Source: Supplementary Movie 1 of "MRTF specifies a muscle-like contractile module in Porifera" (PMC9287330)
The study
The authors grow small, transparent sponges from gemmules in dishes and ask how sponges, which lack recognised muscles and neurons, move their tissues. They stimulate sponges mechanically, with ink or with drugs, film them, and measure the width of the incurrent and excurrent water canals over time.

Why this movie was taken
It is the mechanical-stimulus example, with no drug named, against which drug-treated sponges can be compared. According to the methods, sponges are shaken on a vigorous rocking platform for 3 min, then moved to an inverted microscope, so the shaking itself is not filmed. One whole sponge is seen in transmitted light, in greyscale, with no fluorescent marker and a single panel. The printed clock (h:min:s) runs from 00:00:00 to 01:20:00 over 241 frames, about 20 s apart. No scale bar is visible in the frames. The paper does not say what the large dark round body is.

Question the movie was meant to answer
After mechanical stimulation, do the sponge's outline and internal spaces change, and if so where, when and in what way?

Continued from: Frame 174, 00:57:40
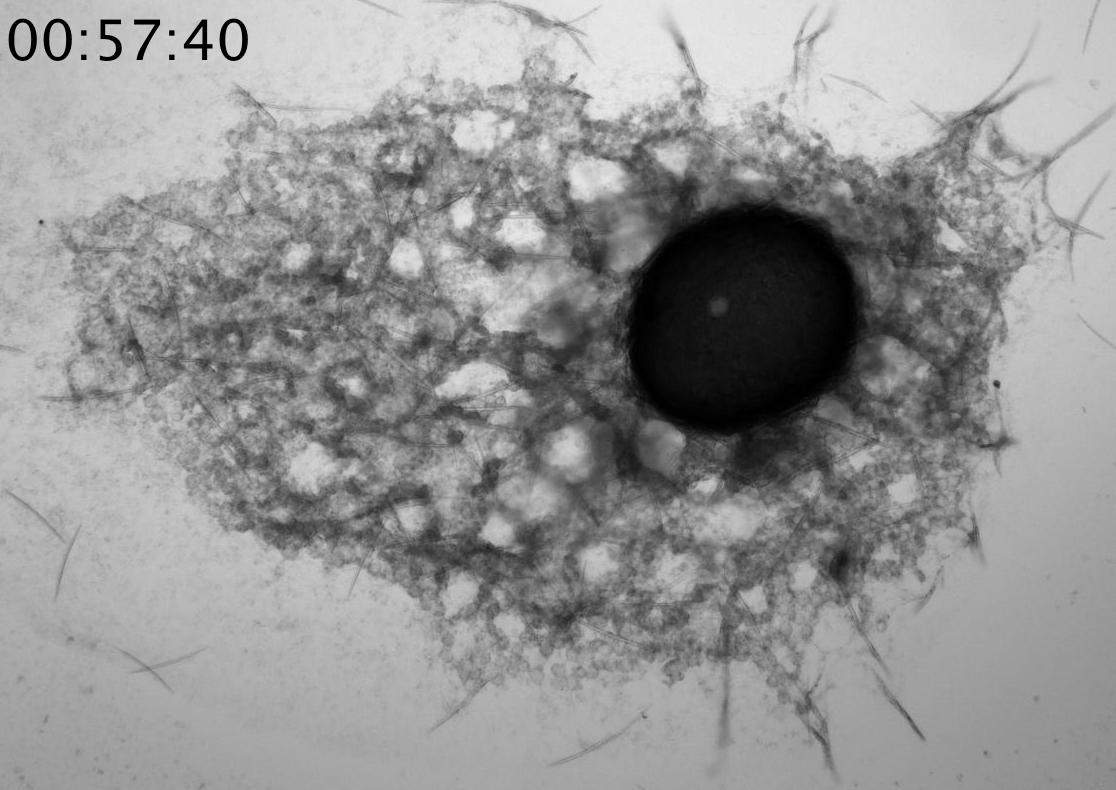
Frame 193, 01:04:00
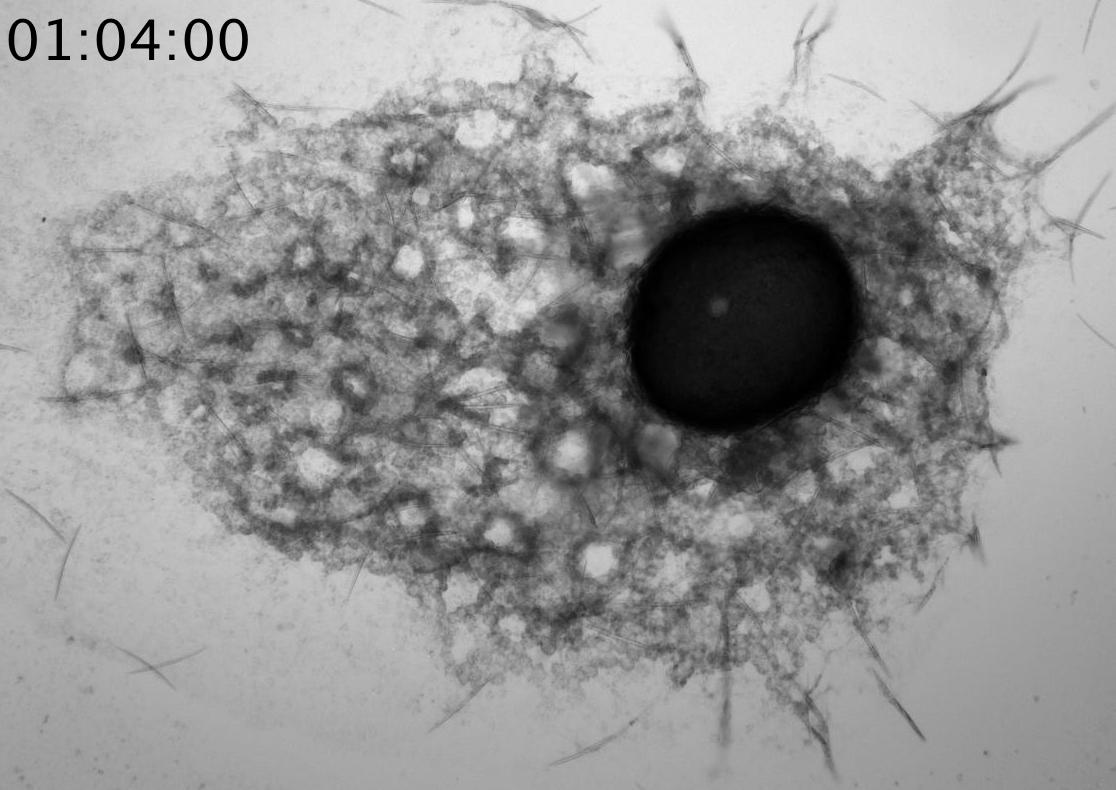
A second strong contraction now sweeps the far half, advancing from the far tip toward mid-body, the reverse of the first wave. At the tip, the translucent space under the thin outer wall enlarges and a dark knot has already formed beside it by about 59 to 60 min. Dark patches and rings then gather farther inward, most clearly after 01:02. One small lumen still keeps a pale centre inside a thickening dark wall nearest mid-body, and others near the lower edge shrink within similar rims. Tissue between these knots turns paler, exposing more spicules.

This repeats what happened earlier around the sphere: pinacocytes probably tighten around narrow canals, bunching their walls and mesohyl, while displaced water thins or stretches the tissue between. The region around the sphere forms no such knots now, so this wave seems to arise locally rather than arrive from there. Which end of the body leads is therefore not fixed by anatomy. The mid-body patch brightens and its rounded units, probably choanocyte chambers, stand out again, consistent with renewed filling.

Closure is still incomplete. The central elongated lumen and the rounded one near the sphere narrow but stay open, and a large lower far-half lumen persists. The outline hardly moves, again favouring internal redistribution.

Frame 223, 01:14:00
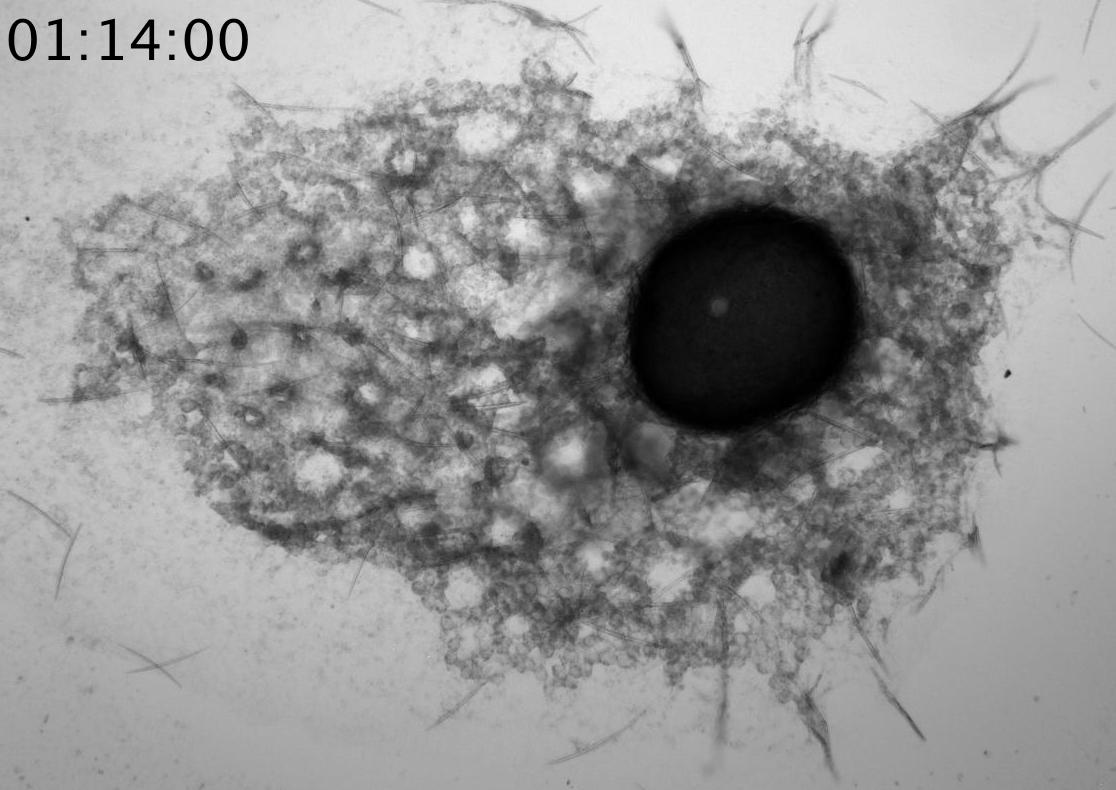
The second contraction now reaches mid-body's edge and peaks across the far half, then starts to reverse. By 01:09 the dark rings tighten into compact, solid knots and the thick-walled lumen nearest mid-body, among the last to close, loses its pale centre, while tissue between them becomes smooth and translucent. Closure has taken about 6 to 7 minutes to cross the far half from the tip. Pinacocytes are probably gathering canal walls and mesohyl into pillar-like knots as water swells the spaces around them.

Relaxation starts at both ends of this region at nearly the same time. At the tip, the thin wall crinkles from about 01:10 and its inflated space has largely collapsed by 01:13, when the knot beside it opens. On the mid-body side, the thick-walled lumen regains a pale centre by about 01:11, and two or three more knots become rings by 01:14, while several between stay shut. Granular tissue re-covers the pale areas as they do so. The crinkling echoes that near the sphere at 22:00, probably because an inflated space empties.

Below the sphere, several lumens widen, consistent with that region recovering. The largest lower far-half lumen, which collapsed in the first contraction, stays open this time, whereas inner lumens spared then have now shut. Which canals close therefore differs between cycles and is not simply a fixed property of each canal.

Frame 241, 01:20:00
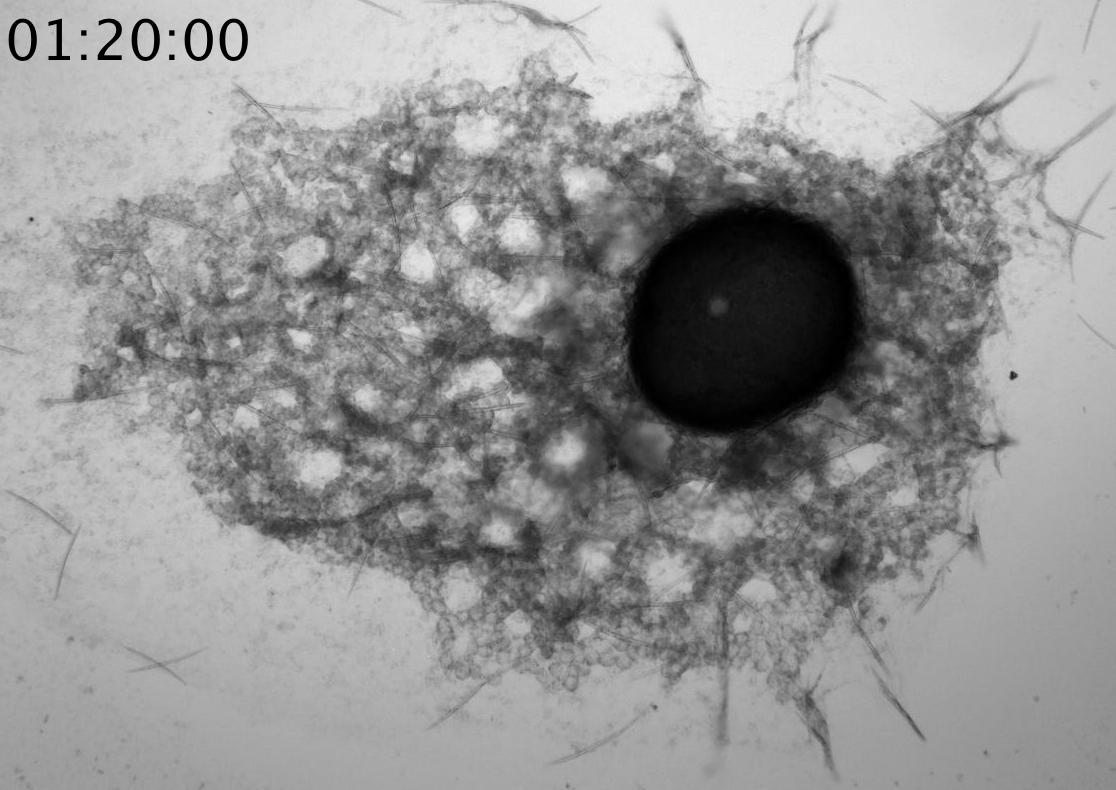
The second contraction now gives way to relaxation across the far half, and most canals reopen where they had been pinched shut. The change is fastest before about 01:17: one thick-walled ring becomes a clear, wide lumen by 01:16 and keeps enlarging, a nearby solid knot gains a pale centre at 01:15 and opens to a slit, and knots toward the lower edge loosen into veiled openings. Reopening is much more synchronous than closure: most knots have half recovered within about 3 minutes, from 01:14 to 01:17, with those between the tip and the inner far half among the last and least complete. No clear travelling front of relaxation can be made out. Pinacocytes are probably losing tension, letting water refill these canals.

Granular tissue meanwhile re-covers the translucent areas and the far tip stays drawn in and ragged, consistent with the inflated spaces emptying, though some water may have left unseen. Recovery is not uniform: one ringed lumen near the upper border becomes more covered. The outline elsewhere barely moves. Over the whole movie, the sponge mainly reshapes its internal spaces through staggered, reversible regional contractions; without an unshaken baseline here, shaking cannot be proved to be their trigger.

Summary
This juvenile sponge is a water-pumping body whose pinacocyte-lined spaces can change shape without recognised muscle. Its canals were mostly open at 00:00:00. From about 8 min lumens narrowed unevenly, and by 15:40 those around the sphere had collapsed into dark, branched knots while pale, thinned tissue spread between them under a smooth outer border. Closure passed from the sphere's outer flank (about 11 to 12 min) through mid-body (about 15 to 18 min) to parts of the far half by 20–24 min. Reopening began above and below the sphere at about 21 min and followed in roughly the same order, with most closed canals open again by 30:40 and those around the sphere briefly up to about twice their first size. After a weak late narrowing of inner far-half lumens, canals around the sphere narrowed again slowly and patchily. A second strong contraction then began at the far tip at about 57–60 min, advanced toward mid-body, peaked near 01:09 and relaxed by 01:20:00; it formed no knots around the sphere. Pinacocyte tension probably closed the canals while displaced water filled other spaces, but neither tension nor flow is visible here. In other shaken E. muelleri, excurrent canals expand and then constrict in a wave starting at one end near the osculum, with incurrent canals thought to do the opposite (PMC11883242); by that account the lumens that shut first here are probably incurrent.

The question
Partly. The internal spaces clearly change: comparing 00:00:00, 15:40 and 26:00 shows canals around the sphere closing and then reopening at many of the same sites, while pale spaces widen and shrink in the opposite sense. The first cycle spreads from the sphere side to the far half; the second, near 01:09, is confined to the far half and spreads the other way. The outline changes far less: the border near the sphere is smooth at 15:40 and drawn in and ragged by 26:00, a shift of only a few per cent of the sphere's width, and the far tip is slightly retracted by 43:40 and 01:20:00. Without an unshaken baseline or control, the movie cannot show that shaking caused this; in other work, unstimulated sponges made only subtle movements (PMC11883242). Incurrent and excurrent canals are not identified with certainty.

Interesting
First, the two contractions travel in opposite directions, each taking minutes, so neither end is a fixed origin. A slow chemical or mechanical relay that can start at either end could explain this; ATP and glutamate are candidates from other work (PMC11883242). I am fairly sure of the directions, unsure of the mechanism; calcium imaging, or cutting the tissue between regions, could test it.

Second, collapsed canals reopen at many of the same sites, and around the sphere they overshoot before shrinking back, but which canals close differs between cycles: the largest lower far-half lumen collapsed in the first and stayed open in the second, while some inner ones did the reverse. Lasting wall attachments could preserve the layout, with closure depending on where each wave passes. In the same study's other movies, thapsigargin made one sponge's canals collapse and reopen, while one also given the myosin light-chain kinase inhibitor ML-7 showed no such collapse, which fits actomyosin tension; each is a single animal. Labelling F-actin and myosin, with dye to identify canal class, could test it.

Third, the second strong contraction could be an after-response, recovery of tissue that was only partly engaged the first time, or a spontaneous rhythm. I am fairly sure it is a distinct wave; long recordings of shaken and unshaken sponges, with repeated stimuli at set intervals, would separate these.

